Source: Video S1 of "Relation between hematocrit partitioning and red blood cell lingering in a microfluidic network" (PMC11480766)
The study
The authors perfuse rabbit red blood cells (RBCs) through a PDMS microchannel model of a microvascular bifurcation, track single cells, and ask how "lingering" (a cell staying at the bifurcation apex rather than passing directly into a branch) relates to how cells are shared between branches.

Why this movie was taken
It is the recording at the lowest of three reservoir hematocrits (10%; measured tube hematocrit about 5.2%). New Zealand rabbit RBCs are suspended in a plasma-like, density-matched medium. Single grayscale view, 40x objective, no fluorescent marker mentioned. The parent vessel is at left, with flow to the right; two daughter vessels run to upper right and lower right; the apex is the wall corner between them. Channels are 9.6 µm wide and 8 µm high. Scale 0.16 µm per pixel (field about 82 µm). Recorded at 395 frames per second, shown five times slower; no printed clock.

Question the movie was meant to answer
How do individual RBCs move, position themselves and change shape as they approach, cross and leave the bifurcation?

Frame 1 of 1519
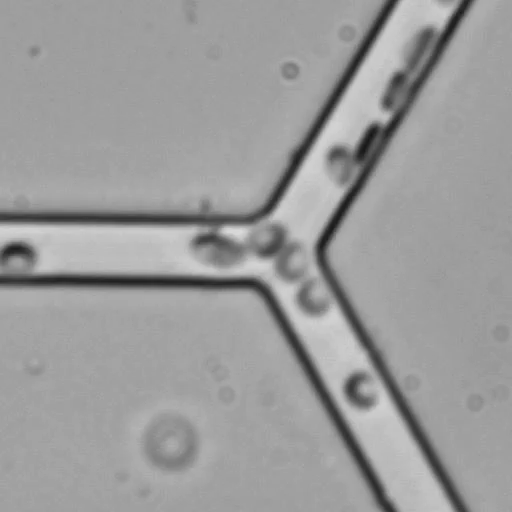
Rabbit red blood cells are being carried through a model capillary fork, where each cell must leave by one of two daughter branches. These cells lack nuclei. Each is a haemoglobin-filled disc bounded by a lipid membrane and a spectrin network, so flow can bend it without much change in area. The channel is only slightly wider than a cell, so cells travel nearly one at a time. In other microvascular work, a cell's branch depends on its position across the parent stream, the flow split and its neighbours. A cell arriving near the dividing streamline can be pressed onto the apex and linger there, possibly diverting those behind it. The experiment asks whether such delays alter how cells are shared.

At this moment the sparse suspension is locally crowded. A close file of cells reaches from the parent mouth into the lower daughter, behind a lone leading cell, while one cell follows well upstream. None is clearly draped over the apex. In the upper daughter, several slender, probably edge-on cells lie along the apex-side wall, leaving plasma-like medium along the opposite side. They probably kept this offset from passing close to the apex. The rounder profiles elsewhere may reflect orientation as much as deformation, and one frame cannot give speeds.

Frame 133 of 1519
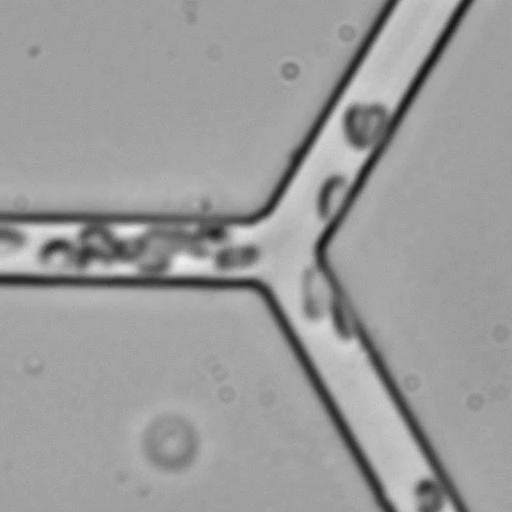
Red cells reach the fork in bursts, so its local hematocrit swings widely around a low average. The opening file cleared, the junction was briefly empty, and now a dense, overlapping train fills much of the parent vessel behind one elongated leading cell. A slow cell upstream could have gathered followers, or the supply may simply be uneven; weak aggregation is also possible. In such a train, neighbours probably push cells off-centre and so influence their choice of branch.

The first clear lingerer has already come and gone. About 40 ms ago a cell turned edge-on against the apex, draped over its lower side and held the corner for roughly 30 ms while other cells passed into both daughters. It now lies flattened on the apex-side wall of the lower daughter, creeping at less than half the speed of free cells there (about 0.9 mm/s), with a pale follower closing alongside. Close passage over the apex therefore does set the wall-hugging offset suspected at the start, and slow near-wall flow with lubrication drag probably prolongs the delay. In the upper daughter a compact cluster leads a curved cell on the apex-side wall. Earlier contacts at the corner lasted only 10 to 20 ms.

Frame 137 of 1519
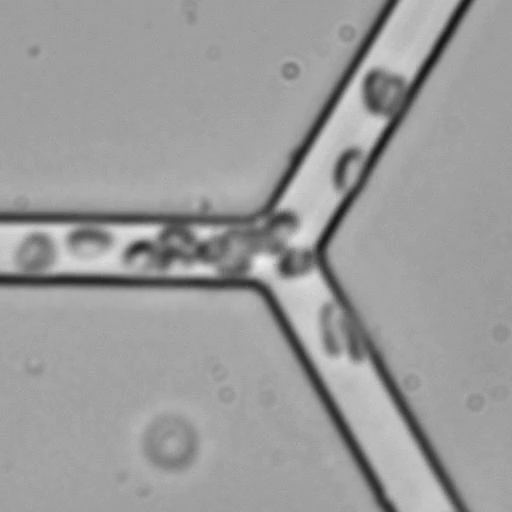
The dense train reaches the fork and its front begins to divide. The elongated leader arrives at the apex shorter and broader, just below the corner. It has advanced less than the cells behind it, so the train is closing on it. Slow, diverging flow near the stagnation point probably brakes and compresses its flexible membrane, although rotation could also shorten its profile. It is a candidate for lingering, but neither its branch nor a prolonged stay is settled. A neighbour that travelled along the upper parent wall bends into the upper daughter, supporting position across the stream as a guide to branch choice.

Cells in the daughters advance about half as far as those in the parent, as expected when the flow divides between two channels. In the lower daughter, the slender cell farther from the apex-side wall draws level with its wall-hugging neighbour, consistent with slower flow near the wall.

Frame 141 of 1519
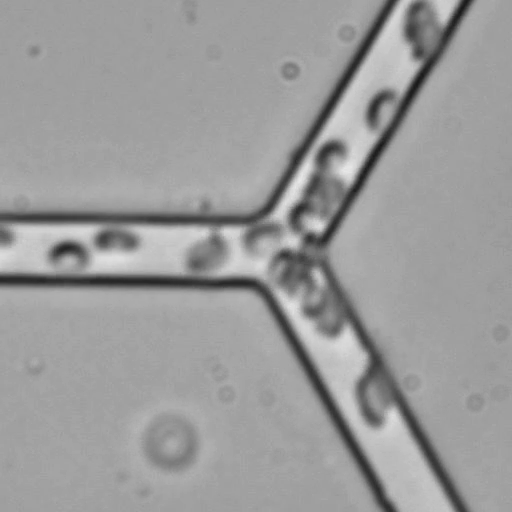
The leading red cell did not linger. It slid into the lower daughter along the apex-side wall and was soon moving almost as fast as the cells ahead, so its pause was only brief braking near the stagnation point. A following cell now presses on the apex, its distorted profile reaching toward both branches. Opposing drag from the diverging streams probably holds it there, making it a stronger lingering candidate, although overlap blurs its outline and its release is not yet visible.

The crowded train splits around this cell. Followers in the upper part of the parent stream turn up and those lower down turn down, strengthening position as the guide to branch choice. Whether the apex cell diverted any of them cannot be told yet.

One curved cell travels near the middle of the upper daughter, so cells do not always hug the apex-side wall. In the lower daughter, the cell farther from the wall appears to be overtaking its neighbour, as expected from slower flow near the wall. Upstream, spacing widens as the burst ends.

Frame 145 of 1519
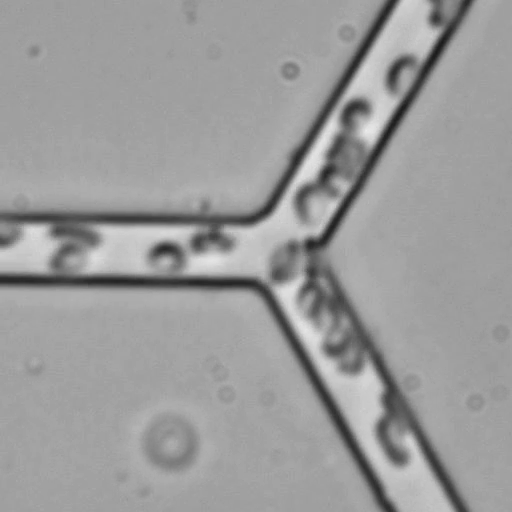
The apex cell is now plausibly lingering. Its dark edge is still caught on the corner while free parent cells have each advanced roughly two cell lengths, about 10 ms at the recording rate. Its body trails along the apex-side wall of the lower daughter, so drag there is probably winning, though release is not visible.

Flow continues around it. The curved follower from the upper parent stream turned into the upper daughter, and the crowded cells beside the apex moved on down the lower one. The broad cell behind has advanced less than the cells following it and sits tilted against the lingerer. Stagnation slowing and partial blockage could both explain this; its branch is the first clear test of diversion.

Cells in both daughters move at similar speeds, a little under half the parent speed, consistent with a near-even flow split. Upstream, two cells travel side by side, so single file is not strict. The knob on one parent cell is a fixed wall spot it overlaps.

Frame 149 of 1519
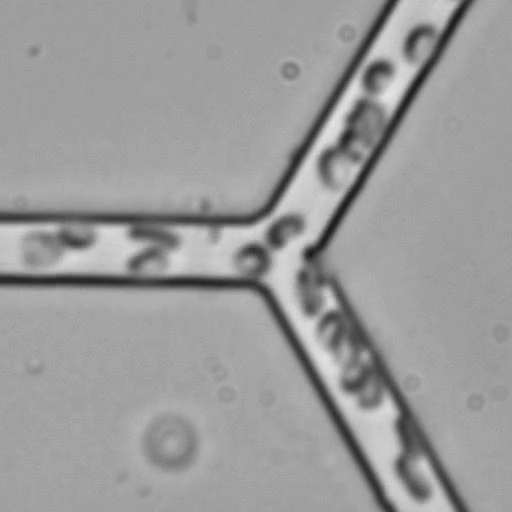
The broad cell that was pressed against the lingerer was not diverted. It slid past on the stream side into the lower daughter, lengthening along the branch and advancing about as far as the cells ahead, so its braking was brief. It already sat below the apex, so its position could explain this choice, and one cell cannot rule out diversion of others.

A grey body and dark edge remain just below the corner, so the apex cell is probably still lingering after about 20 ms. Overlap with the passing cell and the corner's own shadow keeps this uncertain. If it is the same cell, a partial blockage still lets neighbours squeeze past.

The next cell, from the upper parent stream, is bending into the upper daughter and has changed from a flattened to a crescent profile, through bending, rotation or both. Its follower arrives slightly below midstream, with its branch unsettled. Daughter cells still advance at roughly half the parent speed, slightly farther in the upper branch, so the lingerer has not visibly stalled flow in either.

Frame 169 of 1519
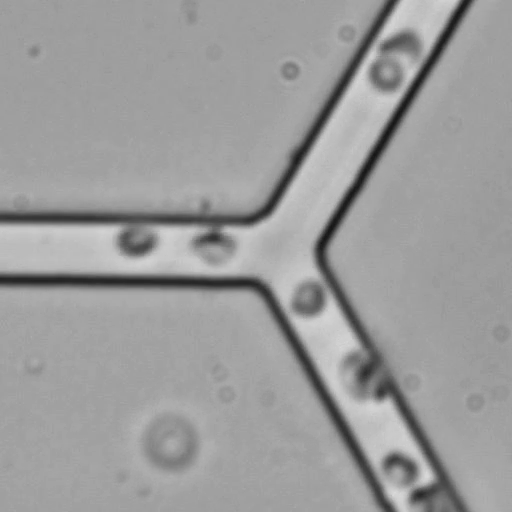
The lingering red cell has let go of the apex and now creeps down the lower daughter. The corner is bare within about 20 ms, so the stay lasted roughly 30 ms, confirming the earlier candidate. Once loose, the cell slides flattened along the apex-side wall at about half the speed of a cell farther out, probably because near-wall flow is slow and lubrication drag is high. The last pale cell of the burst passed close to the apex without lodging and has caught up, overlapping the slow cell. Lingering can thus leave a slow cell that gathers followers downstream.

Two side-by-side pairs split cleanly, upper partners going up and lower partners down. The unsettled follower and a later low-travelling cell also went down. These choices fit stream position, without clear diversion. In the upper daughter, an arc-shaped cell and a ring-shaped one stay paired, keeping their profiles. The burst has passed, and two cells now approach in the upper parent stream.

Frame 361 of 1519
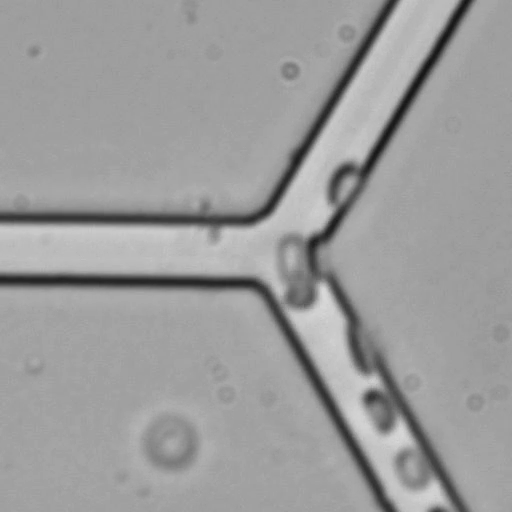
The apex now holds the clearest lingerer so far: a red cell capping the corner, its bent outline reaching onto both apex-side walls. Opposing drag from the two branches, pressing a flexible membrane against the wall, probably holds this saddle shape; simulations show the same straddling posture near a stagnation point [PMC8917159]. The corner was bare about 60 ms ago. A crowded burst then reached it, and the cap has sat there for roughly 25 to 30 ms. Earlier contacts with either side of the apex lasted only about 15 ms.

The long, thin cell flattened along the lower apex-side wall came from the same burst: it touched the corner first, slipped off below and now creeps while free cells run ahead. The curved cell on the upper apex-side wall slid over the other flank. The file in the lower daughter therefore passed before or while the cap settled, so the cap cannot explain it.

Two overlapping cells now crowd just upstream of the cap, one elongated parallel to it. Near-stagnation slowing, blockage or orientation could explain this. They are the first arrivals since the cap settled, and the upper one's branch, not yet decided, is the first test of diversion.

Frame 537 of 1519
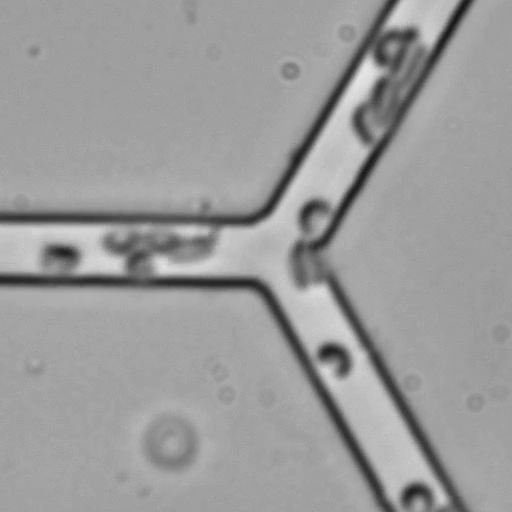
The cap proved a true lingerer. It held the corner for about 60 ms in all, then slid into the lower daughter and crept along the apex-side wall at about a third of free-cell speed. It needed more than 100 ms to leave a branch that free cells cross in about 50 ms. The two cells pressed against it squeezed past into the same branch. The next three arrivals went up, but all travelled just above midstream, so their position explains that without diversion.

Dense groups later turned slender cells face-to-face across the junction. Slowing, diverging flow near the stagnation point probably aligned them, though weak aggregation could help. One stack broke up within about 15 ms, with parts going into each branch. Another passed almost whole into the upper daughter and is the tight cluster there now, so uneven arrival accounts for the present imbalance.

One cell from that last group stayed behind and has capped the corner for about 35 ms. Meanwhile two cells went down, now the spaced, curved pair in the lower daughter, and two went up, so diversion is not evident. A second edge-on cell has just been pressed against the lingerer, as its upper partner curves into the upper daughter. The approaching group, mostly high in the parent stream, should favour the upper branch if position dominates.

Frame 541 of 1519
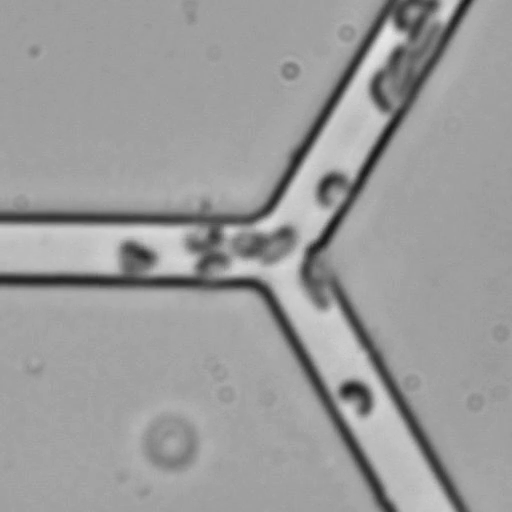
Two red cells are being separated at the apex by the flow into the lower daughter. The cell that has capped the corner for about 45 ms stays against it. The edge-on neighbour pressed on it slides past, its free end moving down the apex-side wall, so together they look like one curved outline with a pale body behind. Parent cells meanwhile advance almost two cell lengths, so the capping cell is plainly lingering. Its membrane probably stays pinned by opposing drag, while the outer cell, farther from the wall, is already in stronger flow.

The curved neighbour, the upper partner of that edge-on cell, separates cleanly into the upper daughter, so contact at the apex did not bind them. The approaching cluster also opens a gap at the junction, which argues against strong aggregation. Its front cell tilts toward the upper branch, as its stream position predicts, but has not yet entered.

The lower-daughter cell advances slightly farther than the upper cluster. Added resistance from those crowded cells could contribute, but so could their lateral position. The last parent cell turns angular, probably by rotating and bending.

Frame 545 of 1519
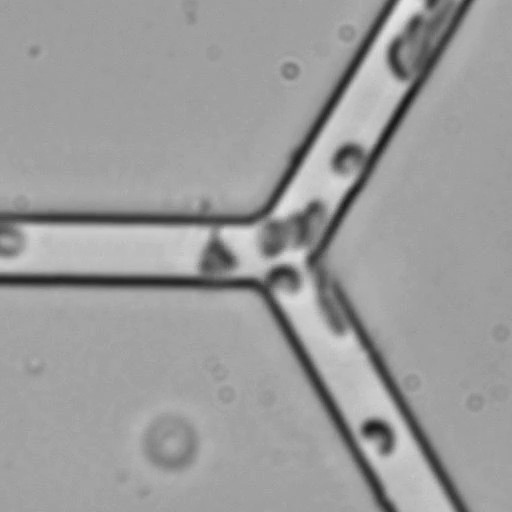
The second red cell now pulls clear of the lingerer and slides down the lower daughter's apex-side wall. Its leading end advances by a little less than a cell diameter, while the lingerer, reduced to a narrow profile at the corner, barely moves. The two still overlap, so their joint outline lengthens as if one cell were being stretched. The lingerer has now held the apex for about 50 ms. Drag into the lower branch is probably beginning to win, because its body lies on that side of the corner.

The crowd behind divides by stream position. The front cells bend into the upper daughter and slow, letting the upper member of the rear pair close up behind them. Its lower partner, now curved, enters the lower daughter along the outer side, despite the cell held there, so diversion is not evident.

The lower-daughter cell again advances farther than cells in the upper branch, consistent with added resistance there, though lateral position could contribute. The following parent cell stays three-cornered; its apparent stalk is the fixed wall spot.

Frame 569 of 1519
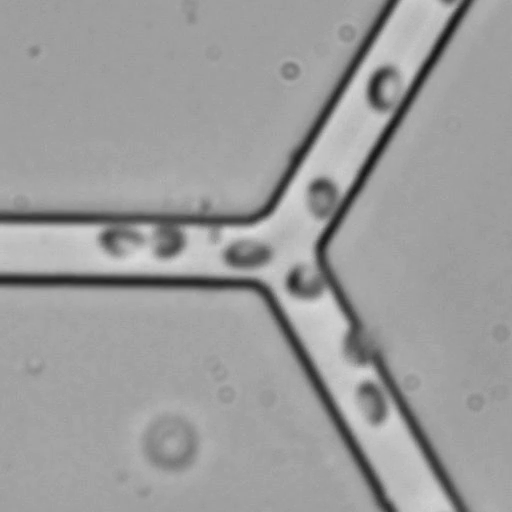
The lingerer has let go after roughly 65 ms at the apex, and the delay has moved into the branch. The neighbour that slid over it moved off with the free cells. The lingerer itself slipped below the corner and now creeps along the lower apex-side wall at about a third of free-cell speed, probably because slow near-wall flow and lubrication drag (or brief adhesion) hold it back. Flow through both daughters stays steady and nearly equal, so this is a local delay of one cell rather than a stalled branch.

A later cell narrows alongside the creeper, passes it and rounds up ahead, so the partial obstruction does not stop followers.

Two staggered pairs split by stream position, upper member up and lower member down, without visible diversion. The three-cornered cell keeps that profile well into the lower daughter, favouring a persistent folded shape over momentary bending at the junction. The upper cluster leaves still compact, through similar speeds or weak aggregation.

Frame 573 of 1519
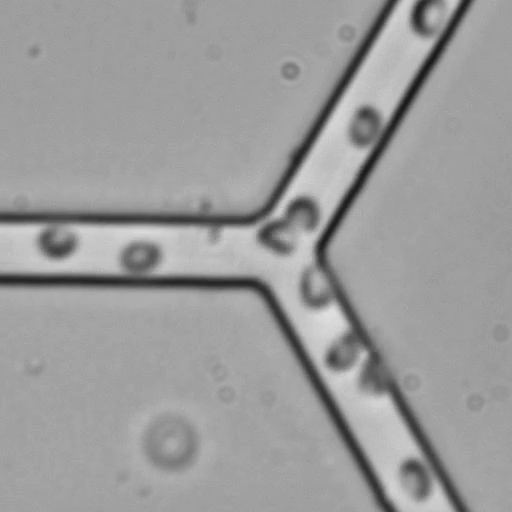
The slow red cell is still delaying traffic in the lower daughter without closing it. It creeps along the apex-side wall at about 40% of the speed of the free cell ahead, and a follower has caught up beside it on the stream side. Free cells in both branches advance almost equally, so this partial obstruction has not visibly reduced flow in the lower branch.

The elongated cell travelling just below midstream brushes past the apex, then slows as it slides down the apex-side wall. Its profile becomes ring-like and then crescent-shaped, through rotation, bending or both. It does not lodge, so a close approach alone does not produce lingering.

Two cells high in the parent stream close up at the junction. The front one enters the upper daughter and the rear one is turning after it, as their position predicts, though the crowded lower branch could also contribute. The rear cell was already folded upstream and now forms a sharper V opening forward; slowing flow probably compresses the pair, but overlap or rotation could exaggerate its fold.

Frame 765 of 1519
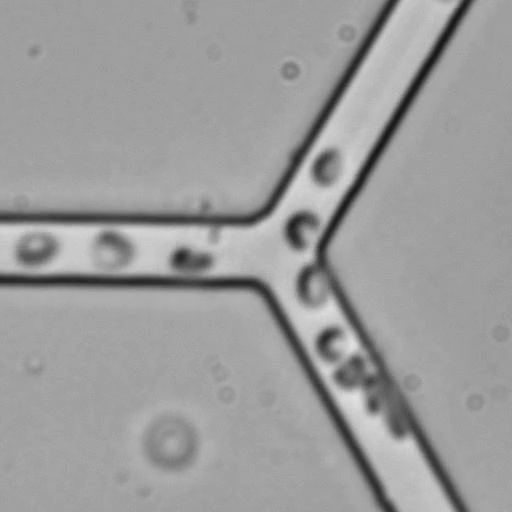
Red cells keep lingering at the apex, and the cost now shows in the lower daughter as a queue behind a slow cell. In these 490 ms the creeper left. A lone cell then landed almost exactly on the corner and straddled it for about 45 ms. Its first follower, above midstream, passed up and the next passed down before it slid into the lower branch itself. Soon after, another cell flattened against the upper flank for about 20 ms and slid into the upper daughter, so release is not always downward. A dense group then sent several edge-on cells down the lower apex-side wall.

The last lingerer pressed edge-on to the corner for nearly 40 ms while two cells squeezed past. It then crept down the lower wall at about a third to a half of free-cell speed. It is the flattened cell now leading the queue: cells arriving behind it have closed up, with clear medium ahead. A slow leader therefore does gather followers, helped by a dense arrival.

The lower branch now holds about twice as many cells as the upper, so lingering has not obviously diverted cells upward. Crescent profiles beside the apex open downstream, probably from bending as flow slows, though rotation also fits.

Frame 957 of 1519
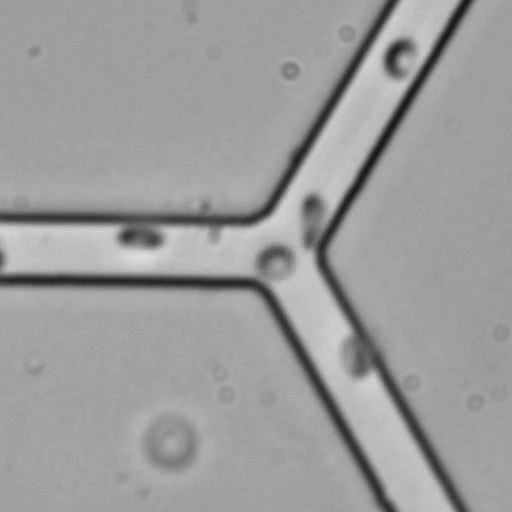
Lingering now favours the upper daughter as well as the lower. Soon after the last view two cells stacked edge-on at the apex. The outer one moved on up, but the inner stayed about 60 ms, bending round the corner into the upper branch. While it leaned there, at least four cells near or below midstream passed beneath it into the lower daughter and fewer went up. Partial obstruction of the upper entrance could contribute, although their positions alone could give this. It then crept along the upper apex-side wall, starting at about a third of free-cell speed, and the tight group seen far along that branch was this cell with faster followers closing up.

Two later cells flattened on the same upper flank for about 20 to 30 ms each and slid up, the second overtaken by neighbours. The lower queue has cleared, so that delay caused no lasting obstruction. Lulls left the apex bare, showing that occupation tracks cell supply.

Now a slender cell turns into the upper daughter, its trailing end close to the corner, but lingering is unproven. A ring-shaped follower sits low at the junction, so position predicts the lower branch. The next cell, flattened high in the parent stream, should go up. The pale cell on the lower apex-side wall brushed the corner about 20 ms ago and slid on without lodging.

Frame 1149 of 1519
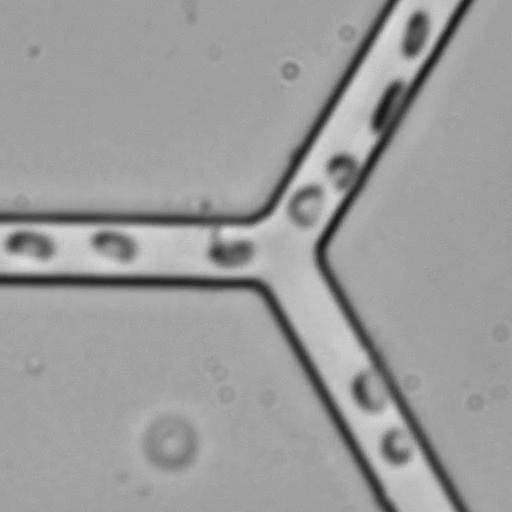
Crowding has shifted to the upper daughter because one red cell after another slips off the upper flank of the apex and slides along that wall. At least five did so in these 490 ms. Each turned edge-on against the corner for only about 10 to 25 ms, then moved flattened at roughly half of free-cell speed. Slender cells lying end to end early on, the rear one angled off the wall, left the branch within about 50 ms and were replaced by a similar pair, so the wall stayed occupied through turnover rather than by the same cells standing still.

Followers gathered behind these sliders. Three cells closed up on one dark, flattened leader, as the lower queue did earlier, so even a short corner contact is followed by delay in the branch. One pale cell slipped down the lower flank instead.

The upper branch now holds four cells and the lower two. Slow transit raises the number present even without more cells entering, so this imbalance need not mean diversion. Three spaced cells now approach near midstream. The asymmetric, curved profiles of the rear two resemble the slipper shapes known from confined flow [PMC6021115], though tilt could contribute.

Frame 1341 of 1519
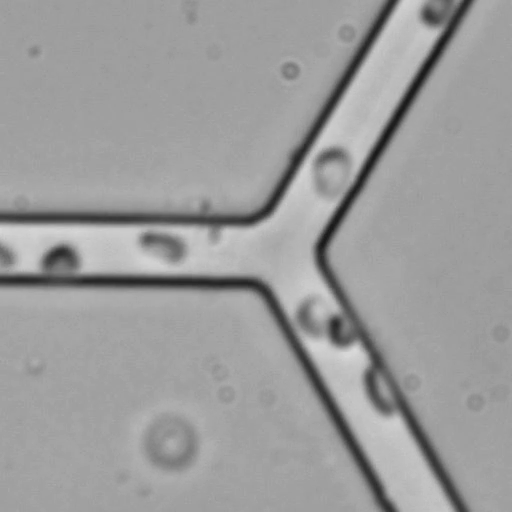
Apex contact takes two forms in these 490 ms: pairs that separate at once and single cells that stay. Twice, two red cells lay on opposite sides of the corner, one leaning into each daughter, and parted within about 8 ms, so diverging flow simply drew them apart. Other cells turned edge-on and held on, mostly for 15 to 20 ms. One pale cell flattened against the upper flank for about 40 ms while neighbours passed on both sides.

Crowding in the upper daughter intensified after a dense group divided at the fork. The slender pair it left on the apex-side wall moved out within about 50 ms. The similar pair seen later was the pale lingerer with another cell pressed beside it, sliding at about half of free-cell speed. Turnover, not near-standstill, kept that wall occupied.

The upper branch has since thinned to two cells, while the lower holds three. The flattened crescent on the lower apex-side wall was draped over the corner about 40 to 50 ms ago, let go after roughly 20 ms, and a faster overlapping pair has caught up behind it. The apex is bare. Upstream, a dome-shaped cell near the lower wall should go down; the slipper-like cell ahead, near midstream, is harder to predict.

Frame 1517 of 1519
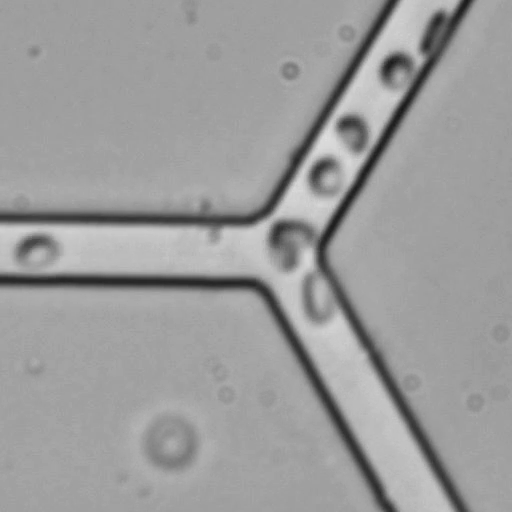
The upper daughter now takes most of the traffic, and stream position explains it. The last three round cells arrived just above midstream and turned up. The pale, oval cell now beside the lower flank of the apex was the lower partner of the third and reached the fork only about 10 ms ago, after the first two had entered. It is therefore not a lingerer that diverted them. A similar pale, ring-like cell touched the same flank about 75 ms ago, slid down the lower branch and left, which is why that branch is empty beyond the new cell.

Real lingering occurred earlier in the interval. For about 60 ms the corner was never clear: one cell straddled it, a second wedged in beside it, and the two were finally drawn apart, one up and one down, as others passed on both sides. In a later dense group, edge-on cells packed across the lower entrance, and another cell held the upper flank for roughly 25 ms. That cell then crept up the apex-side wall at a third to a half of free-cell speed and is the slender leader of the present upper file, with faster cells closing behind it.

A hooked profile, either one folded cell or two overlapping cells, now sits beside the apex, its branch unsettled as the recording ends.

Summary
Flexible, nucleus-free rabbit red cells divide at a model capillary fork, and flow and wall contact set their path and shape. Over about 3.8 s of real time they arrive in bursts separated by lulls. Flow itself stays steady: free cells run at about 1.8 mm/s in the parent and 0.87 mm/s in each daughter, as expected when it divides evenly. Most cells brake and reshape near the apex and leave at once. Around ten times, a cell stays pinned on the corner for about 30 to 65 ms before sliding off, early on mainly into the lower daughter and later into either. The clearest are at about 0.30, 0.36, 0.89–0.94, 1.33–1.39, 1.53–1.57, 1.84–1.88, 1.97–2.02, 3.16–3.20 and 3.62–3.68 s. Released cells then creep along the apex-side wall and gather followers, so each branch's content swings: a lower queue stood at 1.94 s and had cleared by 2.42 s, and upper-wall sliders followed one another between about 2.5 and 2.9 s. Averaged over the recording, the two daughters held nearly equal amounts of cells.

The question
The movie answers most of this. Position is the clearest result: all 23 well-isolated cells with an unambiguous exit went up if they travelled above the parent midline and down if below. Crowded pairs split the same way. Cells became crescents, flattened discs or elongated forms at the junction, though rotation and overlap often mimic bending. Lingerers typically turned edge-on or straddled the corner, a posture also seen in simulations [PMC8917159], and neighbours squeezed past. Diversion was not demonstrated. Followers usually went where their stream position predicted; around frames 781–799 more cells went down while a lingerer leaned into the upper branch, but they travelled near or below midstream. Overlap in dense bursts limits some identities, and times are good to about 8 ms.

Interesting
1. Released cells began at about a third to a half of free-cell speed and sped up along the wall to roughly half to three-quarters (frames 154–184, 370–418, 550–592, 742–780, 800–838, 1480–1519). Followers closed up behind several of them. Delay therefore persists downstream and can raise a branch's cell content without raising its cell flux. I am confident of the slowing. Gradual drift away from the wall into faster flow could explain the speeding up; so could weakening adhesion. Track cells through a longer branch, comparing flux with content; coating the walls against adhesion would separate sticking from lubrication drag.

2. A three-cornered cell kept its profile from the parent well into the lower daughter (frames 541–559). This could be a persistent fold or a stiffer cell rather than junction bending. Confidence is low to moderate, since a single view hides orientation. Test with three-dimensional imaging and single-cell deformability measurements; in vivo, stiffened cells linger less [PMC13351919], so lingering time could be compared too.

3. Cells stacked face-to-face at the junction and left as compact groups (frames 418–436, 514–538, 1468–1480). Flow compression or weak aggregation could do this; one touching pair separated cleanly at 537–541. Confidence in a cause is low. Compare media with and without aggregating macromolecules.

